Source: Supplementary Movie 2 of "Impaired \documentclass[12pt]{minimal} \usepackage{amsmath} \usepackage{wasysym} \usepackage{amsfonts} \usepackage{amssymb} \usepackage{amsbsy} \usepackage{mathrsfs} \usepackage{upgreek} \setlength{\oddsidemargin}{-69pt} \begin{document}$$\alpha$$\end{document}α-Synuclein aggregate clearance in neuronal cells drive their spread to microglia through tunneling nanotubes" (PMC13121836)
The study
The authors expose human SH-SY5Y neuroblastoma cells (called neuronal cells) and human HMC3 microglia to pre-formed α-Synuclein fibrils and compare lysosomes and autophagy in the two cell types.

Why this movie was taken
It is one of six lysosome-tracking movies (control, lysosome with aggregate, lysosome without aggregate, for each cell type). Here live SH-SY5Y cells were given 500 nM Alexa Fluor 568-labelled α-Synuclein aggregates for 16 h, then Lysotracker Green for 30 min. Left panel: Lysotracker, inverted grey, so lysosomes are dark. Right panel: α-Synuclein aggregates, red. The numbered circle and joined line (red at left, white at right) are a software track of one lysosome described as associated with an aggregate. Spinning-disk confocal, 100× objective, five optical sections 1 µm apart. The printed clock runs from 0 to 79 s over 80 frames, about 1 s per frame; the methods state 1.537 s per acquisition and the text tracking over 2 min, so true timing is uncertain. No scale bar is visible.

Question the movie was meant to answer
How does a lysosome associated with an α-Synuclein aggregate move over time in these cells?

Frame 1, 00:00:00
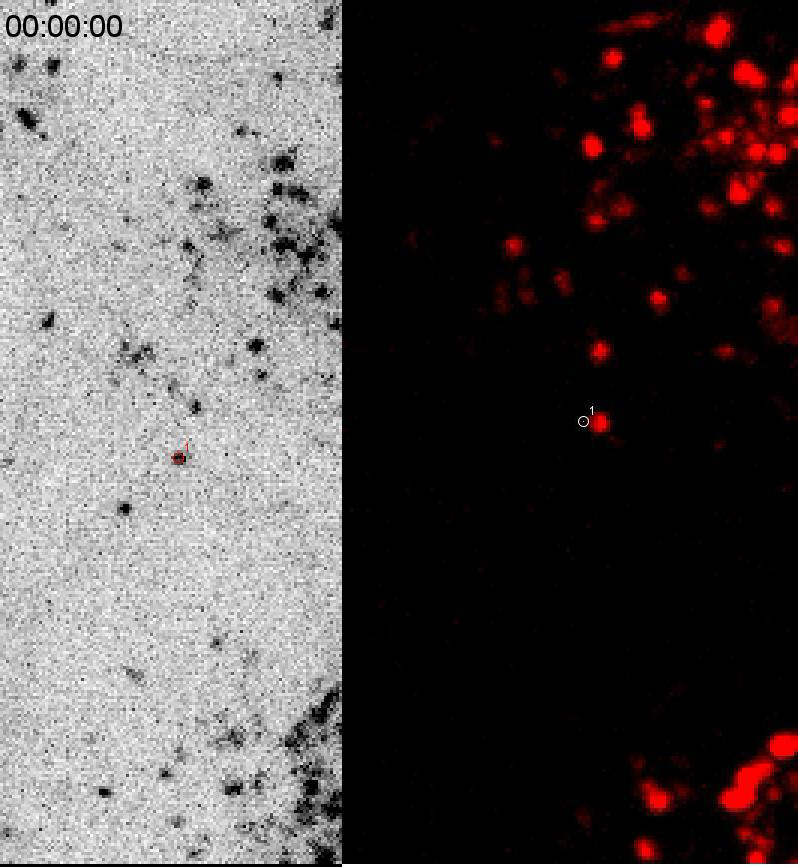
SH-SY5Y cells take up α-Synuclein fibrils by endocytosis and are known to pass them to late endosomes and lysosomes, where acid-dependent hydrolases attack them. Lysotracker accumulates in acidic compartments, so each punctum is an organelle that still holds a low pH, most likely a lysosome or late endosome. In other work, such organelles alternate between pauses, confined jiggling and directed runs along microtubules, with kinesins carrying them outward and dynein toward the cell centre. These trips help them meet endosomes and autophagosomes. The movie asks how one lysosome moves when it is associated with an aggregate, which could load, tether or damage it.

After 16 h, the cells hold many aggregates alongside many acidic organelles. Both crowd into two regions, probably near cell centres, though no nuclear or membrane marker confirms this. The tracked lysosome sits apart from the crowds, perhaps in thin peripheral cytoplasm. Its aggregate lies beside the track mark rather than centred on it, so the two may be docked or the cargo may be inside, with channel offset or movement between exposures separating them. A nearby acidic punctum has no obvious aggregate counterpart, so loading appears uneven. Motion cannot yet be judged.

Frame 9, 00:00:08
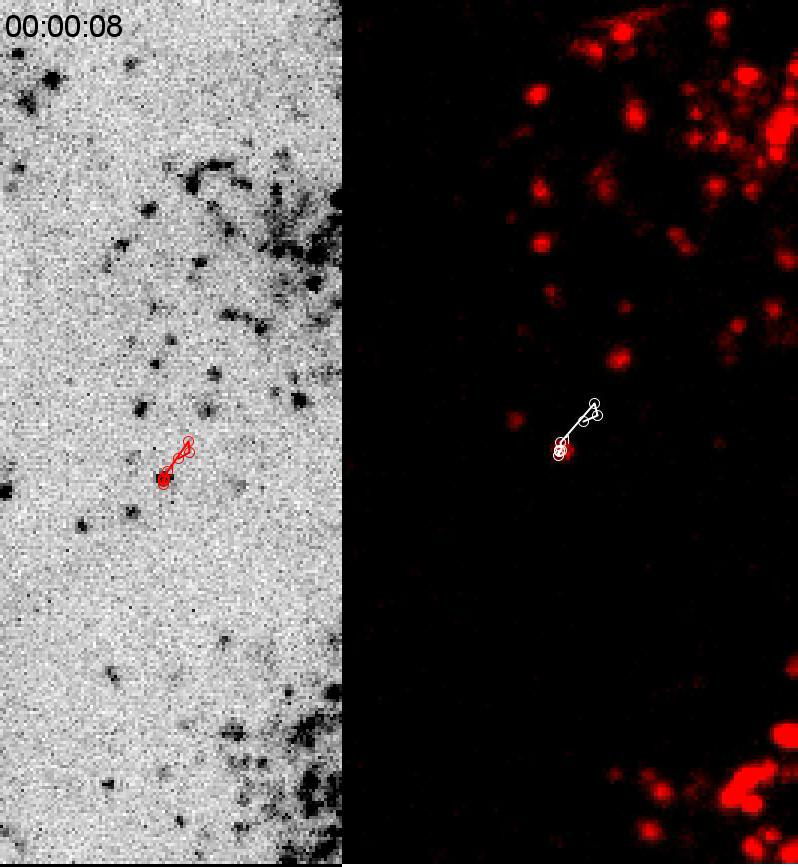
The tracked lysosome makes one short, fast run and then stalls. For the first few seconds it shifts only slightly and turns back on itself. Then, within about one frame interval, it covers most of its path, moving away from the crowded upper region, and from about clock 4 s it only jiggles in place. So abrupt and straight a step probably reflects motor transport along a microtubule, perhaps outward by kinesin, though track polarity is unknown. The later pause could be motor detachment, opposing motors or a tether.

The aggregate trails the lysosome during the run, then rejoins it and stays. This shared move makes a real association more likely than chance overlap, but cannot separate internal cargo from docking; the lag may come from unsynchronised exposures. The aggregate's later dimming is more likely a focus change than digestion.

Many scattered aggregates and acidic organelles of the upper cell also relocate, while the largest aggregates in the lower crowd barely move, so transport remains active but uneven.

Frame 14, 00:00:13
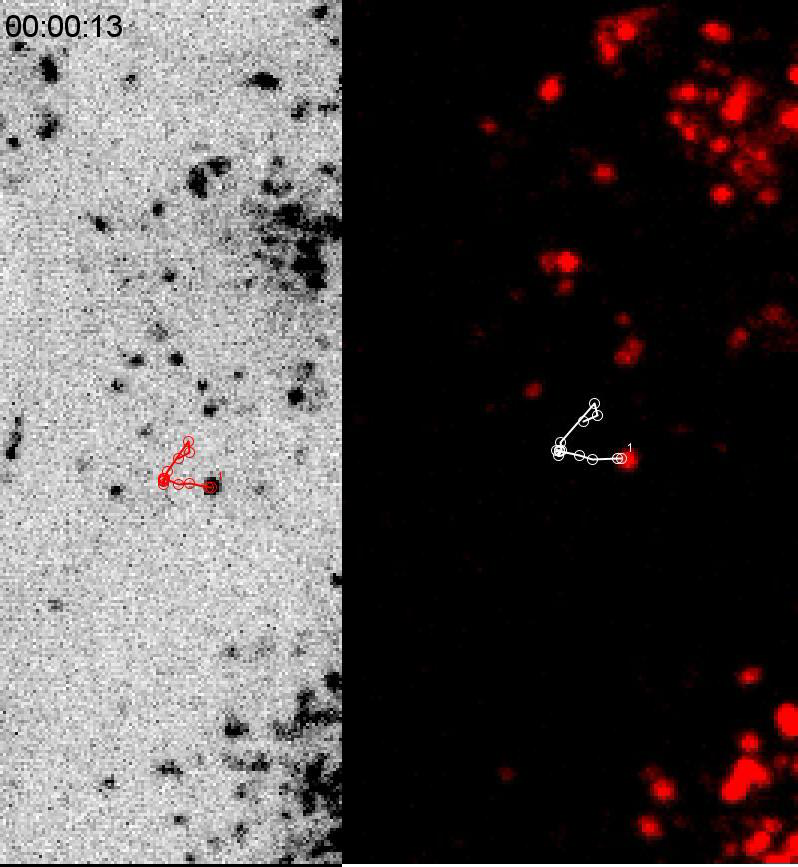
The stalled lysosome starts moving again, so the earlier pause was reversible and not a permanent tether. It lingers until about clock 9 s, then advances over roughly three frame intervals and slows to a near stop by 13 s. This run is more gradual than the first leap and turns sharply, almost sideways, without retracing its path. Probably its motors engaged a different microtubule at a crossing, although a bending or sliding microtubule could also redirect it.

The aggregate again lags slightly during the steps and ends up beside the lysosome. Sharing a second run in a new direction strengthens the case for physical association, but inside and docked remain indistinguishable. Its signal recovers after the earlier dimming, which favours a focus change over digestion. The Lysotracker signal persists, so the lysosome remains acidic despite its aggregate.

Smaller aggregates in the upper cell keep relocating, while the largest in the lower crowd stay nearly fixed.

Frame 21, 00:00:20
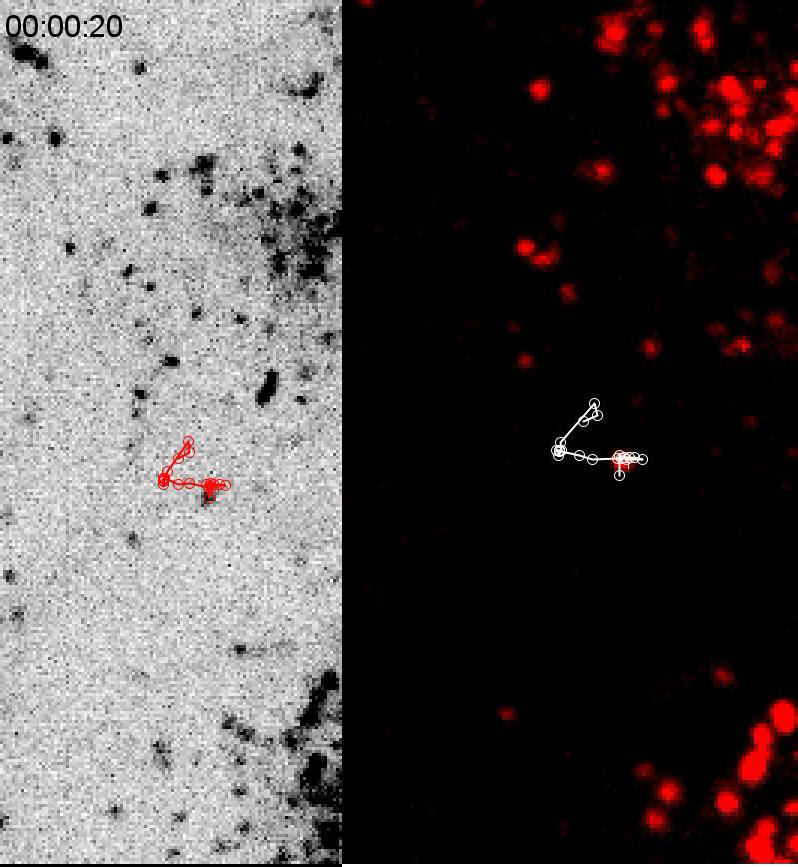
The tracked lysosome reverses, pauses, then breaks off sideways. It creeps a little farther along its second path, reaches its farthest point at about clock 15 s, backs up along the same line and is near its 13 s position by 18 s. Retracing its path suggests one microtubule with opposing kinesin and dynein teams exchanging control, although elastic recoil of a tether is also possible. Net progress is almost nil up to 19 s, so this is a confined phase. At 20 s it takes a single step off that line, about as long as each step of the second run, so a motor could have engaged again, perhaps on another filament.

The aggregate follows the reversal, overlaps the mark during the pause and sits just behind only after the sidestep. A lag confined to movement fits channels exposed one after the other, so it says little about whether the cargo is inside or docked. The lysosome remains Lysotracker-positive.

In the upper cell, aggregates separate and regroup within seconds, so the confinement is local rather than a general arrest. The lower crowd also rearranges over short distances.

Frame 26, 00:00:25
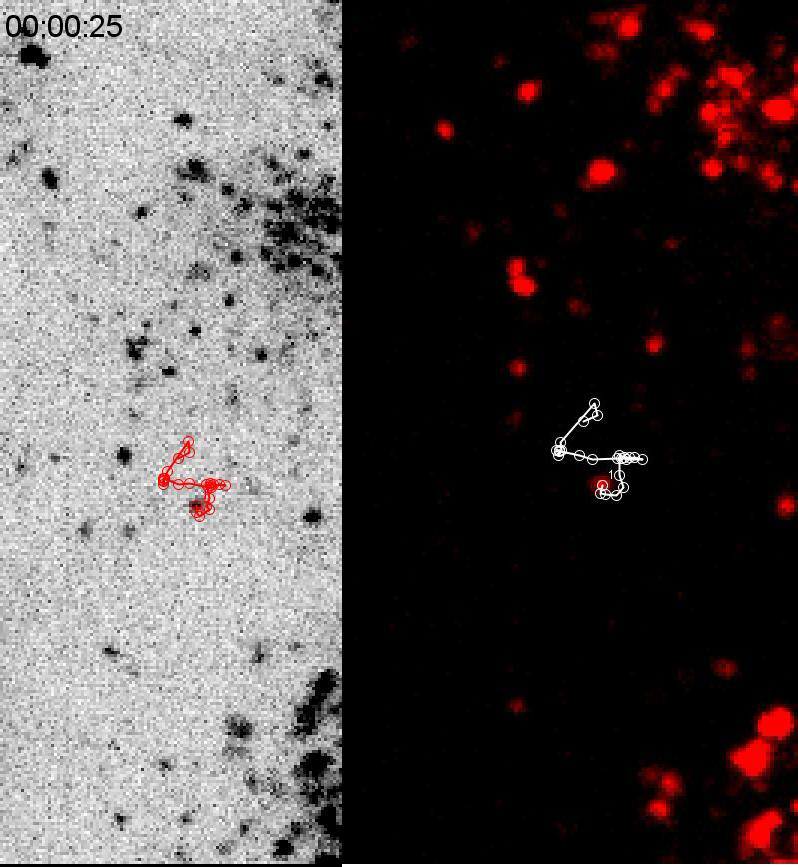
The tracked lysosome drifts slowly around a hook: it continues the sidestep of 20 s, bends sideways by 23 s, pauses, then edges back by 25 s. The steps are much shorter than the first leap, and their direction keeps changing, which fits a weakly or intermittently driven organelle, perhaps with few engaged motors, short contacts with several filaments, or cytoplasm pushing it. A bending microtubule would look similar. The aggregate follows the hook throughout, so the association survives another change of direction. The lysosome's Lysotracker signal is fainter now, but focus could explain that, so it is no proof of lost acidity.

Meanwhile a neighbouring acidic organelle shoots past in about one frame interval and then slows, and a faint aggregate makes a matching move. Carrying cargo evidently does not prevent fast transport here. In the upper cell, a pair of aggregates separates and then touches again, without clear fusion.

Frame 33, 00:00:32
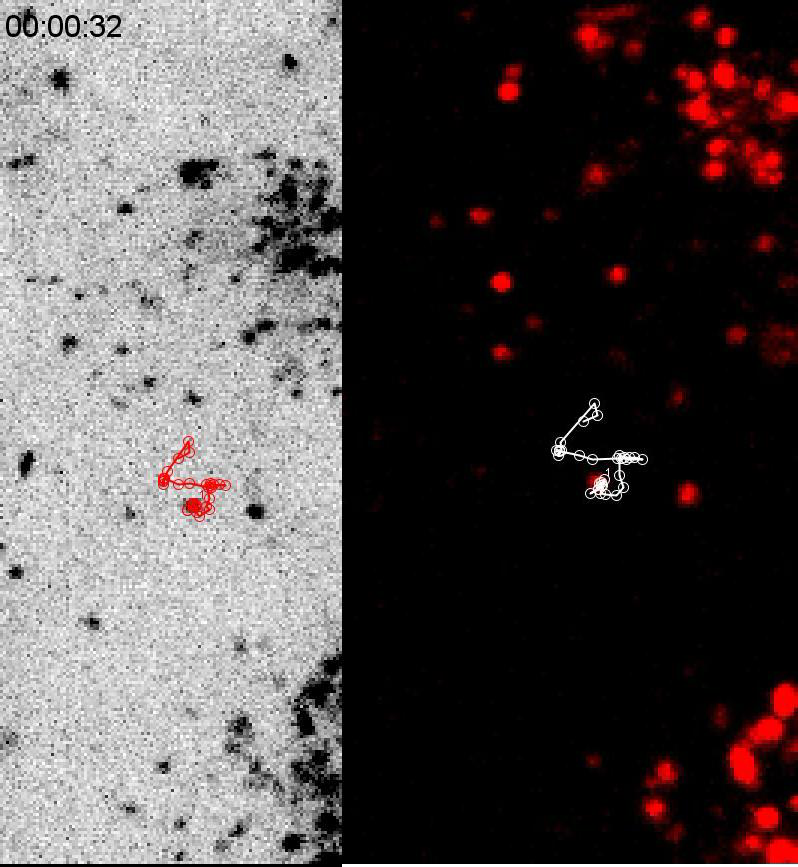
The tracked lysosome now falls into its longest pause so far, after the hook. From 25 to 32 s it jiggles within a small patch, apart from one brief sideways step at about 28 s that it reverses by 30 s. A short excursion with recoil fits weak motor pulls against a tether or opposing motors, or simply crowded cytoplasm. The aggregate makes the excursion too and stays just beside the track marks. Those marks now cover much of the Lysotracker signal, so acidity is hard to judge here.

The stall is local. A neighbouring acidic organelle and matching aggregate approach in bursts, with long steps at about 27 and 29 s and short waits between, then slow short of contact after 30 s. Such bursts suggest repeated motor engagement. Its aggregate falls behind at each burst and overlaps its Lysotracker again at each wait, as sequential exposures of one moving organelle would show; the cargo therefore lies within or very close to the acidic organelle.

In the upper cell, the touching pair parts by 27 s, and one member moves away while the other shifts little. These aggregates probably sat in separate organelles that met and parted, supporting contact without full fusion.

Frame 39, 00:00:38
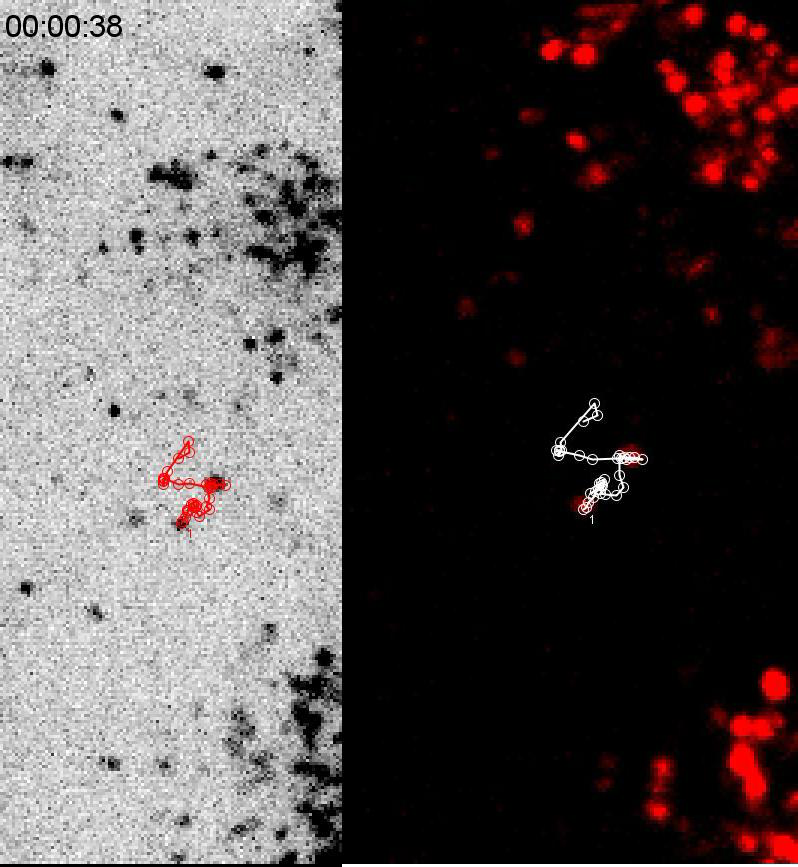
The tracked lysosome leaves its longest pause with a short, slow outing. It stays in its patch until about 34 s, creeps away over the next two or three frame intervals, and settles again by 37 to 38 s. Several small steps in one general direction suggest weak motor pulling or a yielding tether, although passive cytoplasmic drift could cover so short a distance. Its aggregate comes along. Lysotracker signal is visible again beside the track tip, so the organelle is still acidic and the earlier fading is best read as focus or masking by the marks.

The neighbouring acidic organelle keeps approaching, then veers past without visible contact and slows on the tracked lysosome's earlier second path. The two may share a microtubule or crossing there. Its aggregate looks dimmer there while its Lysotracker signal stays strong, but the track marks cover part of it, so neither loss nor digestion of cargo follows.

Near the upper cell, one aggregate speeds out of view by 35 s, while a large diffuse one barely moves. The diffuse one carries no Lysotracker signal above its surroundings, so it may lie in a non-acidic compartment or outside the cell. Transport therefore still differs from organelle to organelle.

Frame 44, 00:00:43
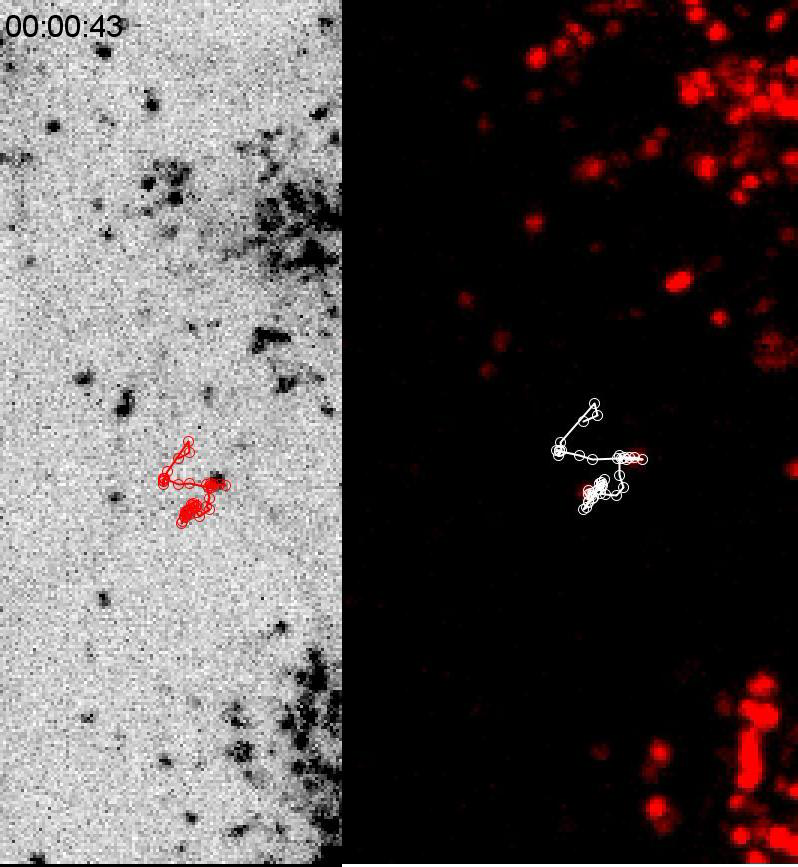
The tracked lysosome reverses its latest outing: after 38 s it creeps back over about two or three frame intervals, then jiggles at the edge of its old patch until 43 s, slightly to one side of where it began. Repeated departure and return supports local confinement, whether by opposing motors, an elastic tether or crowded cytoplasm. The aggregate returns with it, so their association survives another reversal. The track marks again mask Lysotracker, so its acidity cannot be judged here.

The neighbouring acidic organelle shifts back and forth at its new position, where the marks partly cover its aggregate. It has lost its sustained travel, so carrying an aggregate is compatible with both states here.

In the upper cell, one aggregate appears to meet another at 40 s, then separate on the far side by 41 s, probably another contact without full fusion. Below them, an elongated aggregate appears abruptly at 40 s, dims at 41 s and recovers, while advancing step by step toward the upper crowd with Lysotracker signal alongside. It is probably a motor-driven carrier passing through focus rather than new accumulation.

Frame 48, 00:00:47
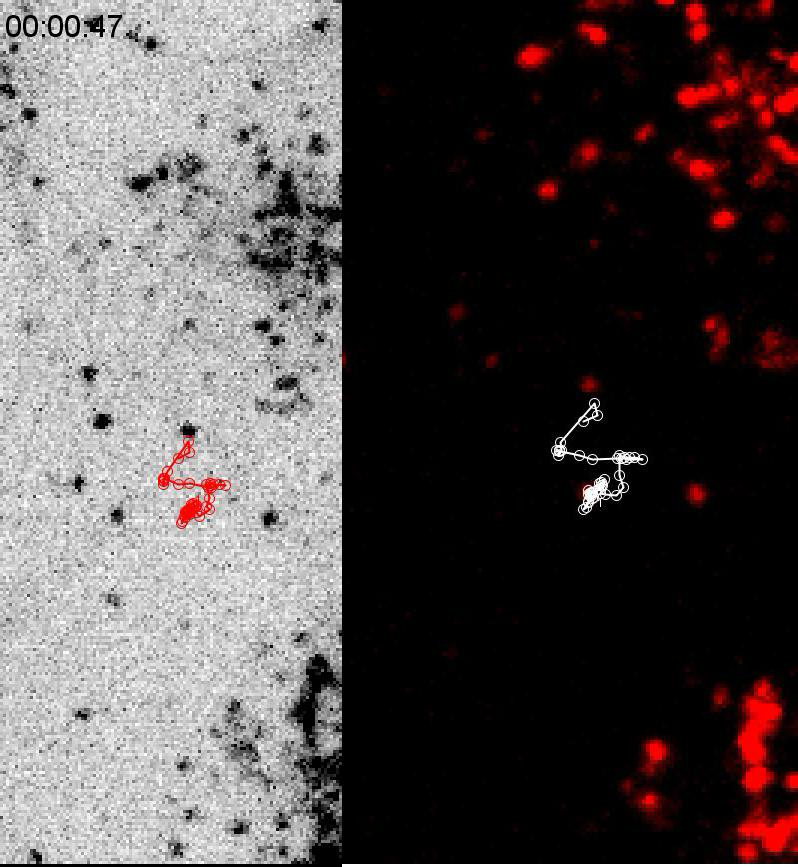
The tracked lysosome stays confined to the patch it returned to. It makes only small back-and-forth steps from 43 to 47 s, and its faint aggregate stays beside the track marks, so the hold on it (tether, opposing motors or crowding) has not yielded.

Two other acidic organelles show that cargo transport nearby is not blocked. The neighbour that had been shifting on the second path reaches its end by 45 s, then leaves with a large step and slows by 47 s. Its aggregate signal is clear once it is off the track marks, so it kept its cargo throughout. Another aggregate-bearing organelle approaches the start of the track, fastest around 45 to 46 s, then slows. Both probably used motors, with pauses where tracks cross or motors detach.

A bright aggregate moves persistently toward the upper crowd, fastest between 44 and 45 s. If that crowd marks the cell centre, dynein is the likely driver. Below it, smaller aggregates gather into a loose cluster, without proof of fusion.

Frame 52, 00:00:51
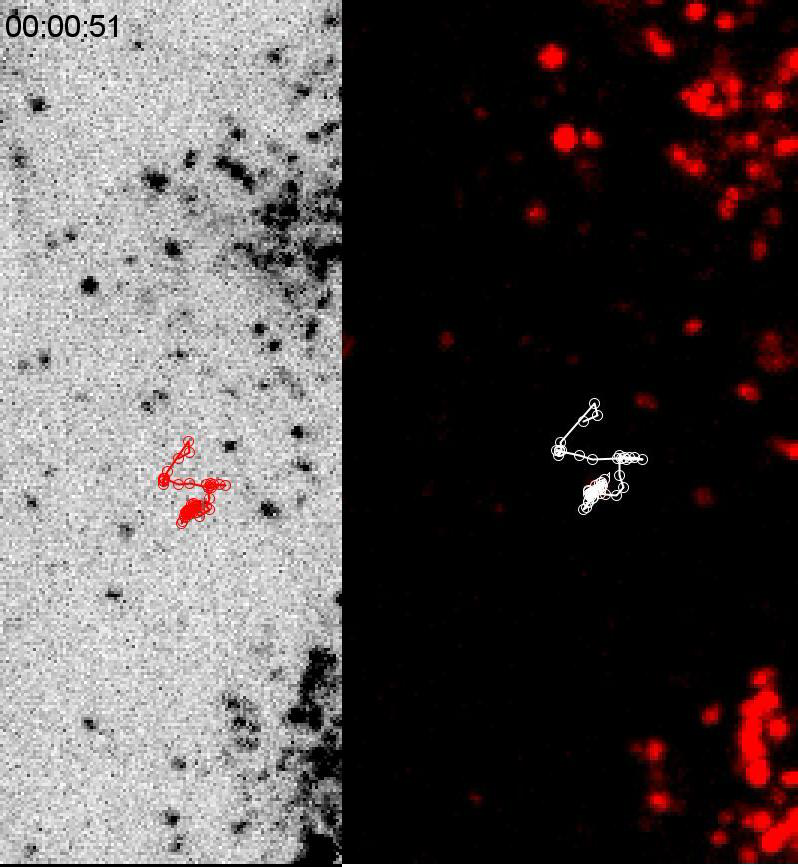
The tracked lysosome remains held in its patch, only jiggling from 47 to 51 s. The track marks largely hide both signals, so its acidity and its aggregate cannot be judged here.

The neighbour that left the second path has also stalled, barely moving after 48 s while its aggregate dims. The organelle that came up to the track's start does the opposite: it sidesteps past it, with the aggregate's main jump between 48 and 49 s, then slows. Its Lysotracker signal and aggregate move together, so this acidic carrier probably had motors engaged while the tracked one did not, or was restrained.

In the upper cell, the loose cluster breaks into separate aggregates by 48 s, so it was a gathering without full fusion. One member apparently heads toward the crowd until 50 s, then falls back. The bright aggregate that had been travelling there stalls at its edge. Farther out, a much brighter aggregate with strong Lysotracker signal appears at 49 s beside the aggregate already there. An acidic carrier has probably arrived there, by transport or from another focal plane; the original aggregate did not simply grow.

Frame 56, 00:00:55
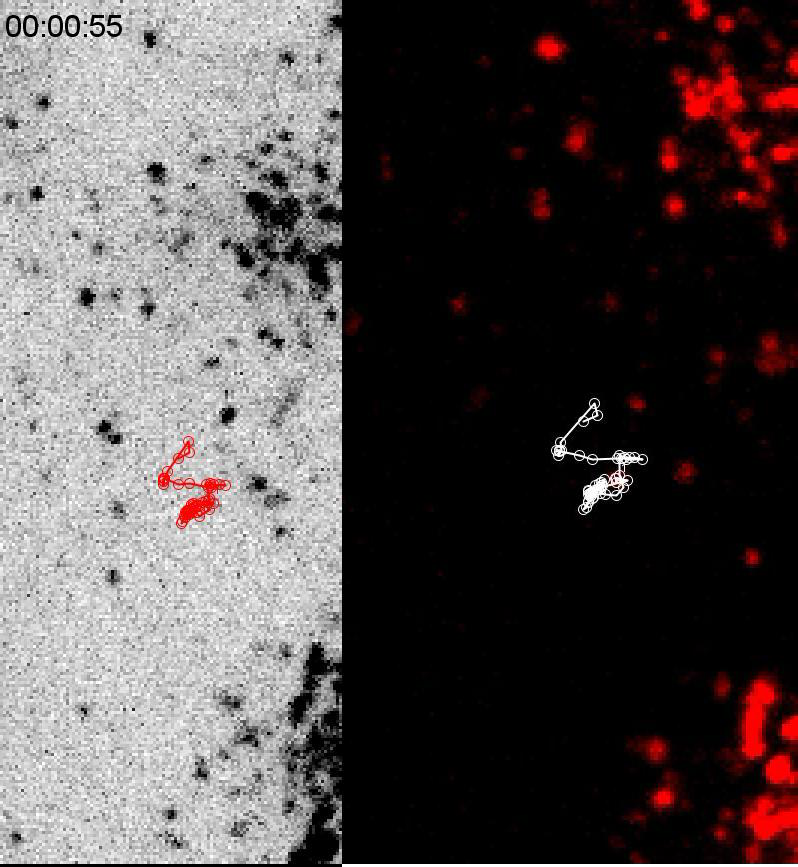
The tracked lysosome escapes its long confinement. It leaves the patch between 51 and 52 s, mostly in one step, backtracks toward the hook that links it to the second path, then only jiggles there until 55 s. The restraint was therefore reversible, so a permanent tether is unlikely. Motors re-engaging on the hook's filament, or the opposing team winning, would explain the backtrack; elastic recoil remains possible. A faint aggregate signal beside the new marks suggests its cargo came too.

The stalled neighbour also resumes, drifting slightly until 54 s and then stepping sideways past the tracked lysosome with its aggregate by 55 s. Farther away, an aggregate emerges from the top of the lower crowd by 53 s and accelerates outward, so that crowd is not a one-way sink. If the crowd is perinuclear, kinesin is the likely driver.

In the upper cell, the bright newcomer and its smaller partner become one unresolved spot by 54 s. At 55 s the spot's aggregate and Lysotracker signals both fall, the aggregate to about its level before the newcomer came, so the newcomer probably moved off or left focus; fusion is not shown. Below them, two fainter aggregates touch at about 53 s and are hard to resolve at 54 s.

